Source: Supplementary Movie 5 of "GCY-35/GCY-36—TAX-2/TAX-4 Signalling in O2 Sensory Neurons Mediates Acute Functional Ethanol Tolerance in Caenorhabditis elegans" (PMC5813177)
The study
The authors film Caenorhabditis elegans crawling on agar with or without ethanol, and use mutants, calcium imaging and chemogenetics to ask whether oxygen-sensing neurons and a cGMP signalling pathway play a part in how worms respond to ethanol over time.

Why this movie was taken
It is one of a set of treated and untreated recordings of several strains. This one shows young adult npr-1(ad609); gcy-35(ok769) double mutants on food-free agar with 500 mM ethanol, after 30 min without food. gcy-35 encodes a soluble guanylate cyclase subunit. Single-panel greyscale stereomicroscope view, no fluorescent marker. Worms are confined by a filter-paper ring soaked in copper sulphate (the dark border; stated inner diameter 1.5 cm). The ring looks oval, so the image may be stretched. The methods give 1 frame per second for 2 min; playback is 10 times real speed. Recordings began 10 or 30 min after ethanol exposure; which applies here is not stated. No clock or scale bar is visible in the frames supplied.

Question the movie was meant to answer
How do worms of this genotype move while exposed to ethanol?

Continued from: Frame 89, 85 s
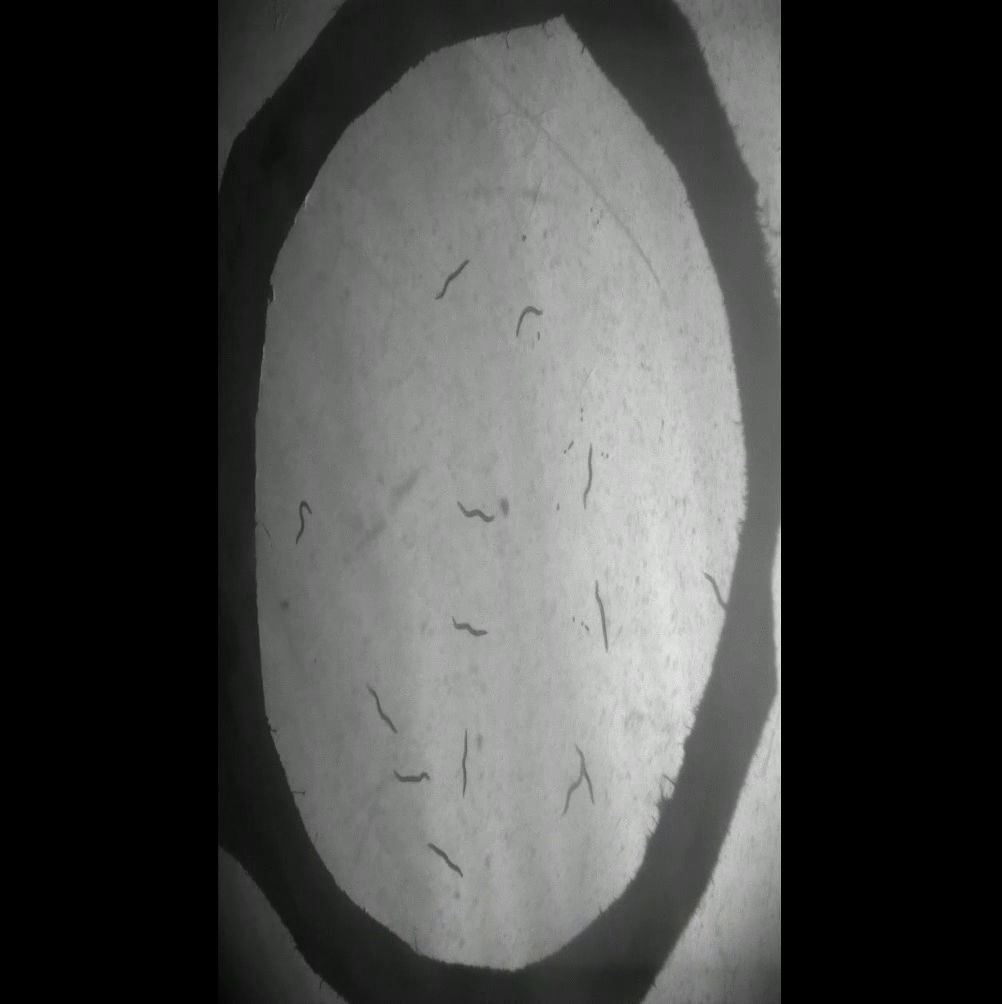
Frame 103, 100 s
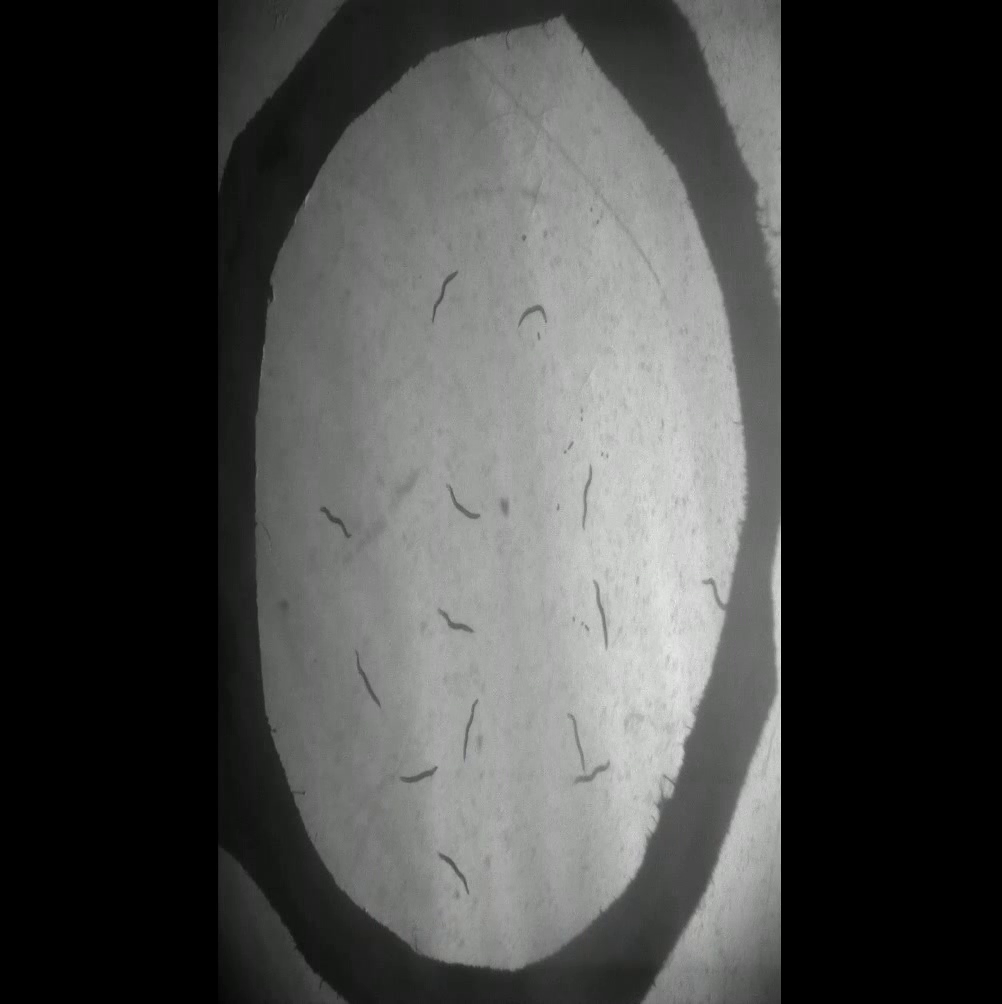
The left-side worm completes its turn: the hooked end leads the body around the bend and inward by about 93 s, then the worm creeps. Because that end had also led before the reversal, it is very probably the head, and the sequence is the usual reversal, turn and forward run. Ethanol again leaves reorientation working while sustained crawling stays slow. Two lower-left neighbours advance about half a length, most others two fifths or less, and the long right-hand worm barely moves.

The worm below the upper pair slides slowly through its hook, so that bend too now gives travel. At the copper border, the exposed end bends from side to side with little further emergence, so the fast retreat has stalled while the other end remains at the barrier. The worm went in with that hidden end leading for more than a minute, so the exposed end is probably its tail and the retreat a true reversal; the head is still not resolved directly.

The touching pair stay in contact for most of this interval, but one bends across the other's end while the other slides away. This is passing contact rather than clumping; loss of GCY-35 is known to suppress npr-1 aggregation on food, though these worms have none.

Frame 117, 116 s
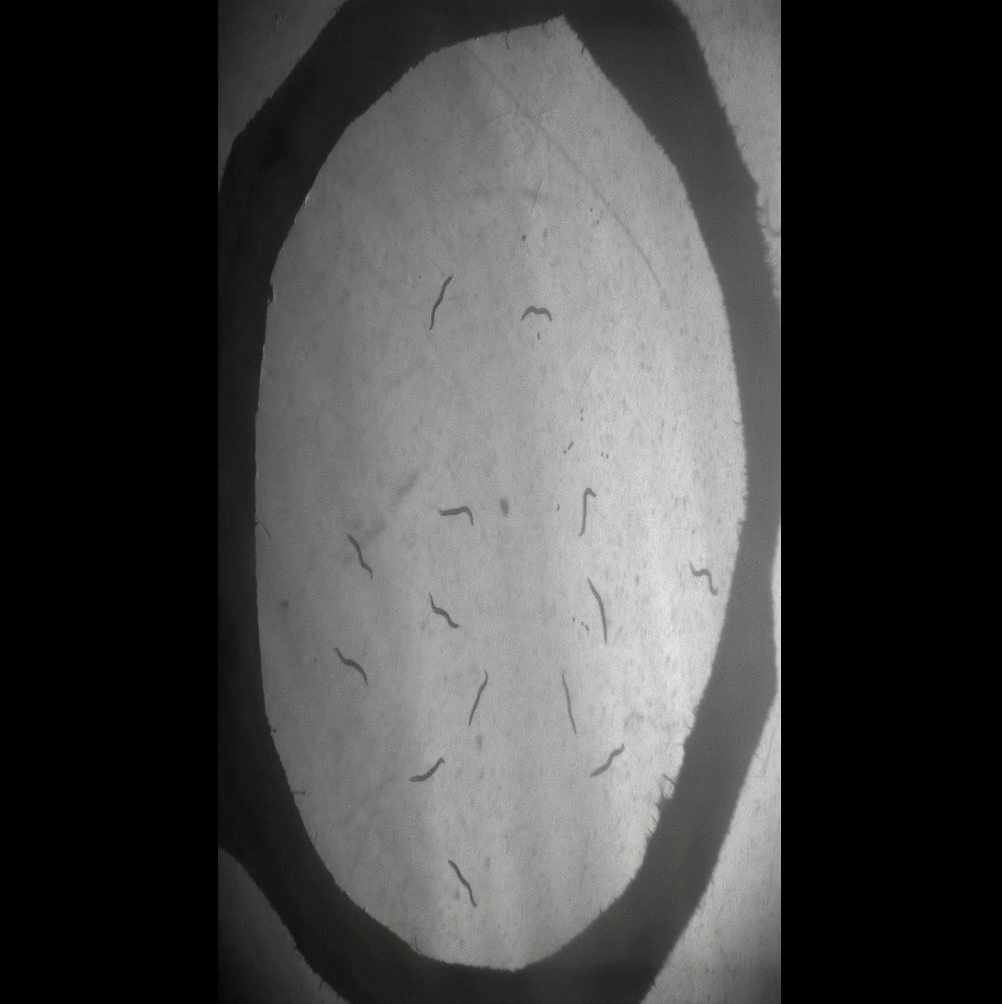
Brief changes of direction now interrupt several runs, so command switching still works late in this ethanol recording. The central worm creeps with its upper end in front until about 104 s, backs up for some 3 s at up to 0.13 mm/s, then bends that same upper end aside and leads off on a new heading, the body threading through a nearly fixed crest. This fits a short AVA-type reversal followed by head-led reorientation. The upper right-hand worm has led with its lower end since 0 s, so its change of travel at about 112 s is probably also a reversal; here the end that bends into a hook is the one that had trailed, probably the tail, so it has not yet turned.

The copper-border worm comes clear at about 102 s, slips back into contact by 104 s, then frees itself again by about 115 s with strong bends. Its motor circuit therefore survived the encounter, though repeated contact shows that avoidance is not decisive; delayed ASH signalling is one explanation and weak motor output another.

The left-side worm travels most of a body length, faster than its earlier creep, while the touching pair separate and crawl apart. The long right-hand worm and the worm below the upper pair gain little. Drive varies within individuals as well as between them, without clear group-wide recovery or evidence isolating GCY-35's role.

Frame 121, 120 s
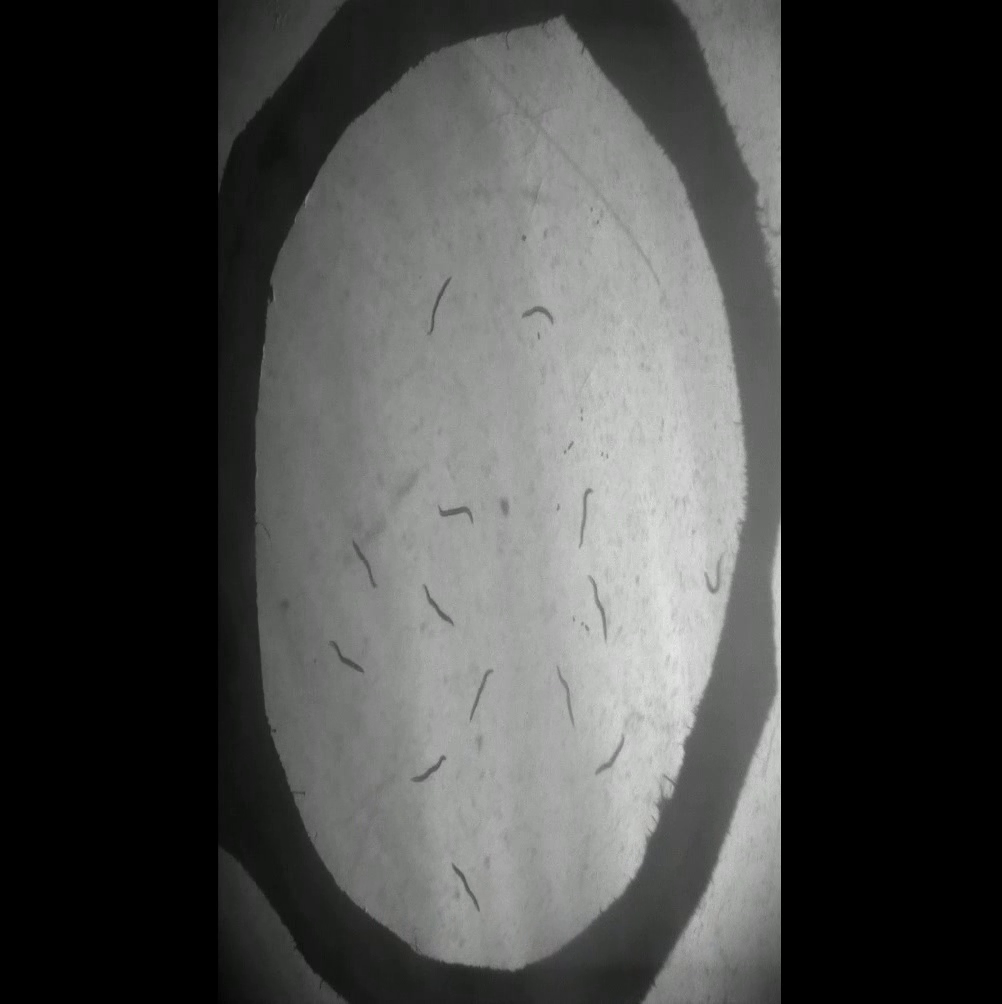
The worm freed from the copper border now changes direction, so its escape circuit produces more than a retreat. The end that left the border last swings up alongside it between 117 and 118 s, then leads while the rest of the body is drawn through a fixed bend. That end also led the way in, so it is probably the head: the worm went in head first, backed out, and is now steering away with a deep turn. ASH-driven reversal remains the likely trigger, though the new path hugs the barrier.

The upper right-hand worm slides out of its hook with the unhooked end leading, about a fifth of a length. It thereby resumes its original direction, so its reversal was brief and ended without a turn. Others advance a third of a length or less, some in opposite directions.

To the end, these npr-1; gcy-35 worms crawl slowly and intermittently under ethanol with turning intact, and show no collective recovery: the typical speed stays near 0.02 to 0.03 mm/s in every quarter of the recording. This one movie cannot separate GCY-35's contribution from that of ethanol.

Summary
Young adult worms crawl when body-wall muscles on opposite sides contract and relax in alternation, sending bends along the body; command neurons select forward or backward travel. In other work, losing NPR-1 heightens oxygen-driven arousal, losing GCY-35 disrupts cGMP signalling in URX, AQR and PQR, and ethanol depresses motor output partly through SLO-1 channels.

Here 14 double mutants kept crawling for 120 s, but slowly and unevenly, typically at 0.02 to 0.03 mm/s. From 0 to 46 s most covered a body length or less per 15 s, while two bent repeatedly with little travel; by 53 s both were progressing. Three low worms released deep bends between 55 and 70 s. One worm reached the copper border at about 53 s, went about half into it by 70 s, backed out in a burst at about 71 to 73 s, was briefly clear at 102 s, was free by about 115 s and turned alongside it by 120 s. The left-side worm reversed from 74 s and completed a turn by 93 s; the central worm did so between 104 and 116 s. Typical speed was the same in each quarter of the recording, so there was no collective recovery.

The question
On ethanol, these worms crawl slowly and intermittently, alternating near-pauses with short runs, yet retain deep bends, reversals and turns. Sustained glides rarely exceed about 0.06 mm/s, but brief bursts, several of them apparent reversals, reach about 0.11 to 0.17 mm/s. Speeds assume that the ring is a 1.5 cm circle and that the stretched image can be corrected to it.

The study's other recordings help with cause. Untreated worms of the same genotype move about four to six times faster, so ethanol treatment is the likely reason for the slowness. Under ethanol, npr-1 single mutants move about twice as fast as these double mutants, double mutants carrying a gcy-35 rescue transgene about three times as fast, and wild-type N2 about as slowly. That pattern suggests that GCY-35 helps npr-1 worms keep moving on ethanol. It rests on one recording per condition, about a dozen worms each, with exposure times not stated, so it is suggestive rather than proven. A gcy-35 single mutant on ethanol is not among them, and two minutes is too short to judge recovery.

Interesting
Reversing and turning resist ethanol better than sustained crawling. Several worms backed up in fast bursts or completed sharp turns, then crept (3–15 s, 55–70 s, 71–93 s, 104–116 s). I am fairly confident of the pattern, but not of its cause. In other work, 400 mM ethanol slowed basal crawling but raised the speed of tap-evoked reversals (PMC12157217). Tracking heads while imaging calcium in AVA, AVB and SMD, with and without ethanol, could test whether backward drive is spared.

One worm went about half into the copper border and stayed in contact for almost 20 s before backing out. Ethanol may delay ASH-driven avoidance or slow the motor response, but copper contact may have been poor. Confidence is low from one animal. Copper drop tests with ASH imaging, across genotypes and ethanol doses, would separate these.

Motor drive differs persistently between some individuals: the worm below the upper pair gained little more than one body length in 120 s, while the left-side worm covered nearly that in a single 15 s interval. I am fairly sure of the difference. Ethanol uptake, arousal state or health could explain it; tracking the same worms before, during and after exposure, with internal ethanol assays, could distinguish them.

